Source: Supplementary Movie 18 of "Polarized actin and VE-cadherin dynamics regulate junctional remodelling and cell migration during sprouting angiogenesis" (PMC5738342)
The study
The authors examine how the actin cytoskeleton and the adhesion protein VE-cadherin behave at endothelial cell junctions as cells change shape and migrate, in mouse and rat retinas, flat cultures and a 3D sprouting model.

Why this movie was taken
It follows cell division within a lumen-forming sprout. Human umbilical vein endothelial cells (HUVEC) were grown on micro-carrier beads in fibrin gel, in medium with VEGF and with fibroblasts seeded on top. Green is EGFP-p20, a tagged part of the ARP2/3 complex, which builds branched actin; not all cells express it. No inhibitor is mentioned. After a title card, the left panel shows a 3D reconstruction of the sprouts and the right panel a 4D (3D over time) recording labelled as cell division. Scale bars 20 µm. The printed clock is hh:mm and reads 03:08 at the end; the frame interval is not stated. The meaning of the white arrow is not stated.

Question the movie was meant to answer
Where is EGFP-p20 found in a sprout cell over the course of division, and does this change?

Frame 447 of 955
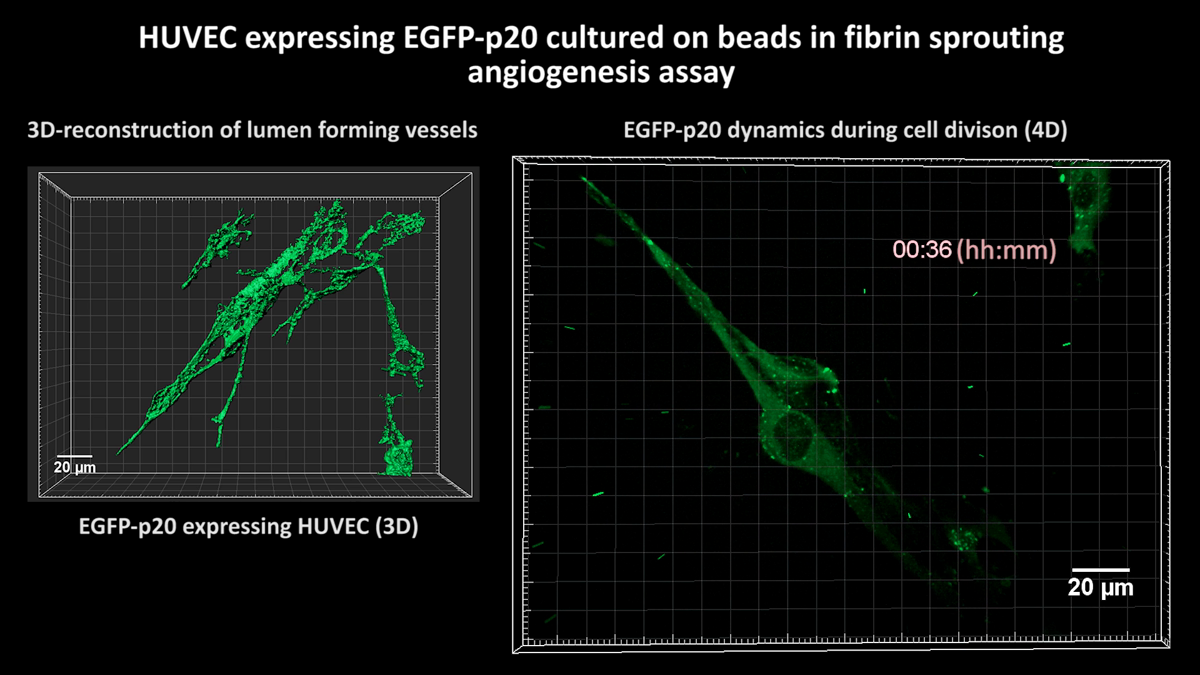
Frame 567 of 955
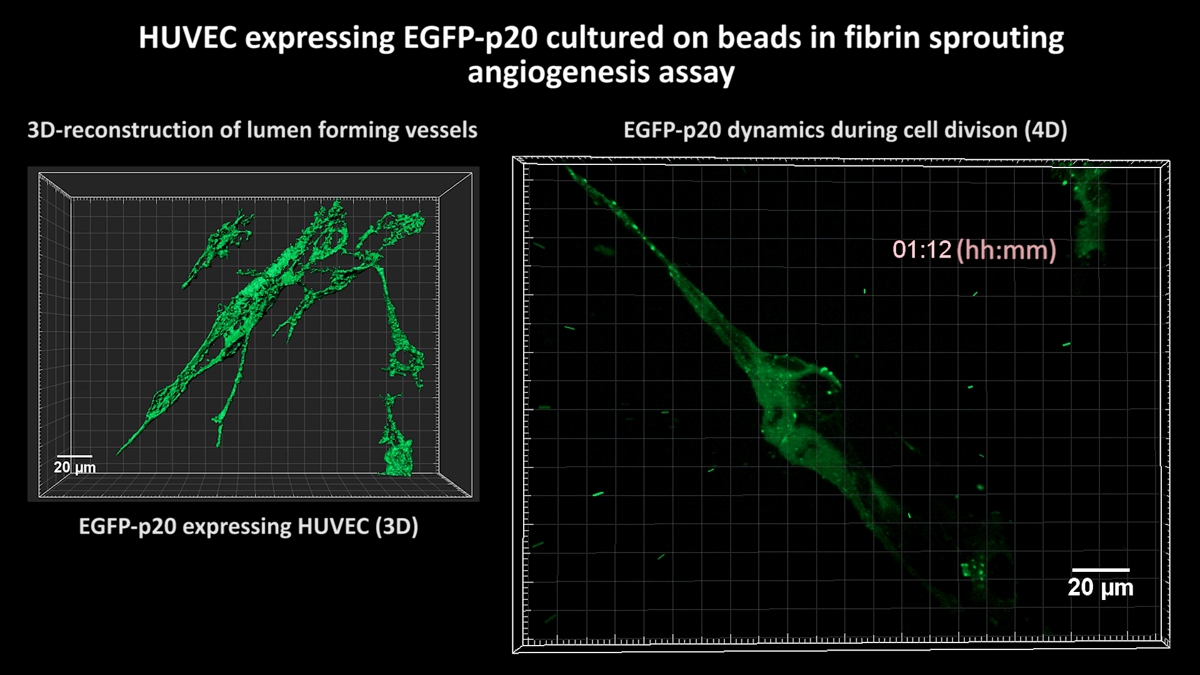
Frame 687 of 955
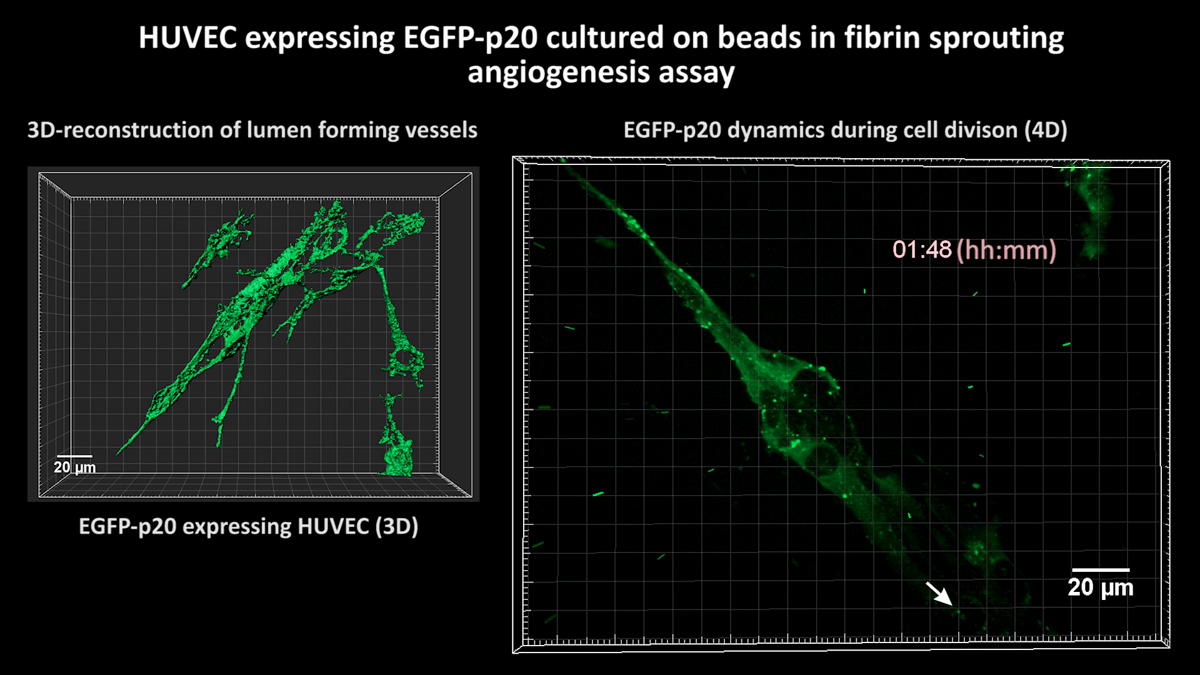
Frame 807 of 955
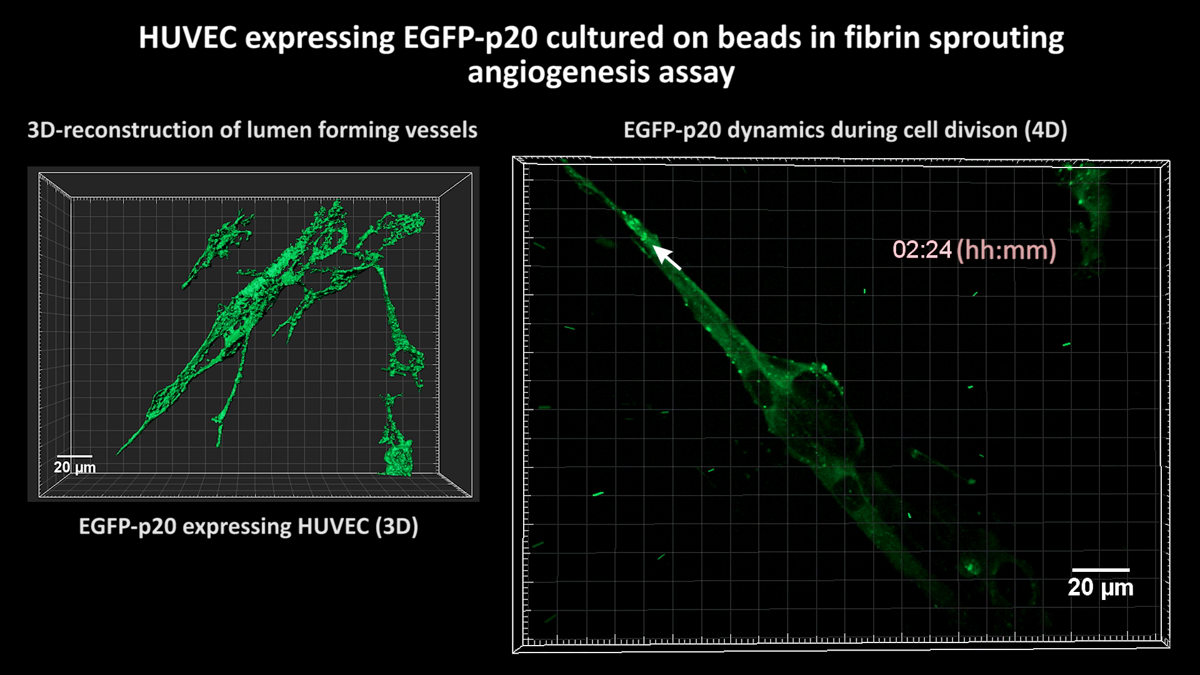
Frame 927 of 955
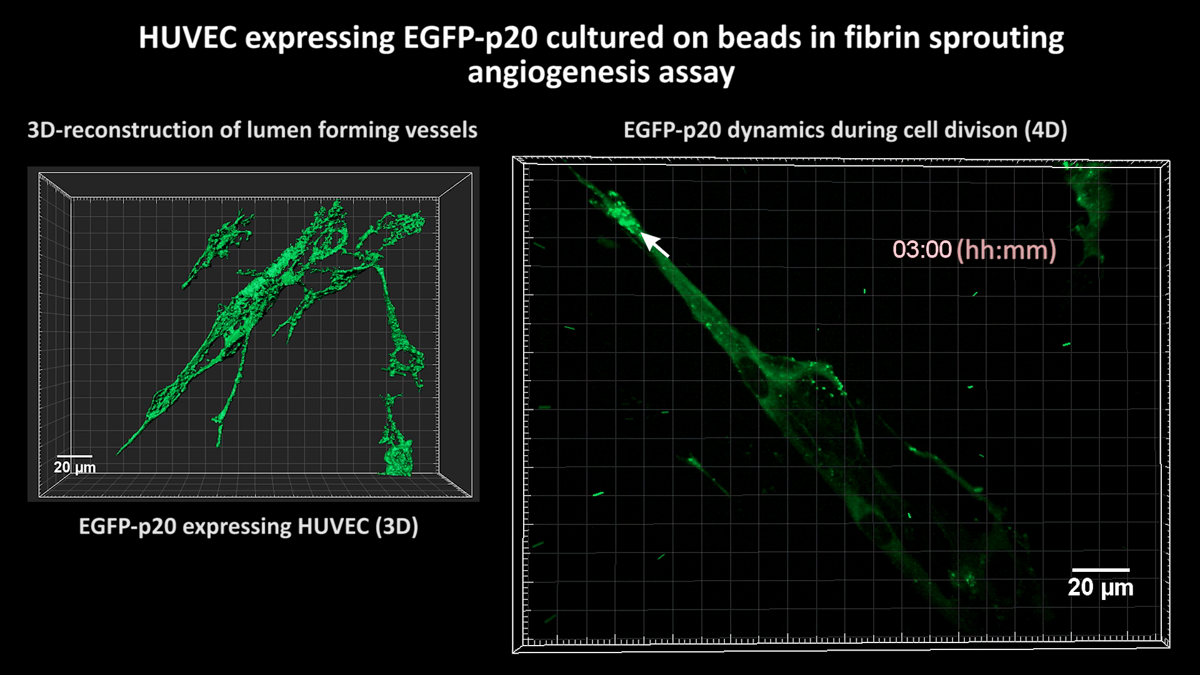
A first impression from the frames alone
EGFP-p20 appears at the new daughter contact as a line, breaks into puncta and lasts under an hour. Seen: EGFP-p20 is smooth in mitosis. It gathers at the cleft from about 01:12, forms a short line sharpest near 01:24, breaks into puncta that stay strong to about 02:00, and halves by about 02:09. Neighbour clusters do not follow this course. Known: in dividing HeLa cells Arp3 reaches membranes facing the bridge only late, and actin marks new junctions in zebrafish sprouts. Inference: a timed pulse of branched actin may seal the new endothelial contact and then be removed as the junction matures. The line-to-puncta change could mark a continuous membrane contact becoming discrete junction sites, or vesicles leaving the bridge.

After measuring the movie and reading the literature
Branched-actin marker arrives after the cell splits
In the one human vessel-sprout cell division filmed, a tagged part of the branched-actin machinery showed no build-up in the one image of the nearly closed cleft, then lit up where the two new cells met again, broke into spots and faded about an hour later.

This rests on one division in one movie, and its key claim on one image of the furrow. No test of function was possible: the division has no actin, VE-cadherin, membrane or midbody label and no drug.

When a cell divides inside a vessel wall, its daughters must build a new junction without leaving a hole. Movie 18 follows one such division with a tagged ARP2/3 subunit. The first reader saw the tag gather at the new contact as a line, break into puncta and go within an hour.

The line and puncta are there. In mitosis most bright spots around the division site fade. One image catches the furrow almost closed, about 01:09: the neck is 10 px, near 3.5 um, down from 38.5 px three minutes before, and the tag is not enriched (0.95 of flanking cytoplasm). Three minutes later the daughters have pressed back together over 29.5 px and a line lies along the contact (1.52, rising to 2.19 by about 01:21). It lengthens, then fragments. Spot signal peaks at 84-96 min and is near its pre-mitotic level by 129-138 min. Constant debris argues against a gain change.

Several measurements narrow the first reading. Signal dips near 102 and 117 min, and later patches sit on the lower daughter's edge as the cells draw apart. The upper daughter's outer edge follows much the same course (r = 0.88), and the lower tail keeps some spots in mitosis and peaks earlier, at 78 min. The neighbour's cluster does not follow (r = -0.27). So much of the pulse is probably a general return at mitotic exit, with the contact one place where it lands. An older edge spot inflates the peak.

The paper gives the signal one sentence, as the contractile ring, and likens it to yeast. The movie fits that poorly: the line appears after the neck image and grows as the contact widens. A ring signal shorter than the 3-min interval, or diluted at a thin neck, is not excluded.

Late arrival is known: in fixed HeLa cells Arp3 is absent from the early furrow and enriched once it has contracted. In zebrafish sprouts daughters pinch to a bridge, reconnect and form a junction with actin at the division plane. What is left is a live time course in one endothelial division: a new case of a known kind.

No division was seen in sampled frames of five other movies. The decisive test is fast imaging of EGFP-p20 with myosin II and VE-cadherin through many sprout divisions, adding CK666 only after the furrow closes. If ARP2/3 makes the junction, the contact should fail to widen or gain VE-cadherin.

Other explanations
1. Contractile ring or its remnant (the authors' reading), about 15%. For: right plane, an edge-on line. Against: no enrichment in the 1 image with a 10 px neck; the line first appears with the contact at 29.5 px and lengthens. Not excluded: a ring signal lasting under 3 min between 553 and 563, or one diluted at the thin neck.
2. Midbody/bridge structure, or vesicles near the bridge, about 15%, mainly for late puncta. For: HeLa Arp3 is also on vesicle-like structures near the bridge. Against: a line of about 10 um is long for a midbody. No marker separates these.
3. Overlap of two labelled cells in projection, about 3%. Against: the contrast fragments and later vanishes while the cells stay labelled.
4. Focus, bleaching or display gain, about 2%: debris constant while signals rise and fall locally.

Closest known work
Nearest, PMC2527559 (opened): fixed HeLa; Arp3 not enriched in the nascent furrow in anaphase, strongly enriched near the ring once the furrow is fully contracted, then on cortex facing the bridge and on vesicle-like structures. Same late timing and place. Left as new: a live time course in 1 endothelial sprout division, with the line following a re-widening contact, fragmenting and fading.
PMC4610218 (opened): live zebrafish sprouts; furrow closes to a thin bridge, the connection thickens, daughters reconnect, a new junction expands and F-actin accumulates at the division plane. Differs: the label is stable F-actin, not an Arp2/3 subunit, and actin is already present in the furrow.
PMC10908825 (abstract only): branched actin at the ESCRT-III cone before abscission; much smaller structure.
PMC7815704 (opened): JAIL review; the one passage found does not describe Arp2/3 in division.
PMC6119192 (abstract only): junction-based lamellipodia in zebrafish endothelium; no division in the abstract.

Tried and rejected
Rejected: exposure/bleaching artefact (debris constant); contact-only pulse (upper edge r = 0.88, tail earlier); a simple single decay (two dips). Disfavoured, not excluded: contractile ring. Looked for a second division in five other movies: none in sampled frames. Two searches for Drosophila Arp2/3 at daughter interfaces did not return the papers I recalled, so that lead is untested.

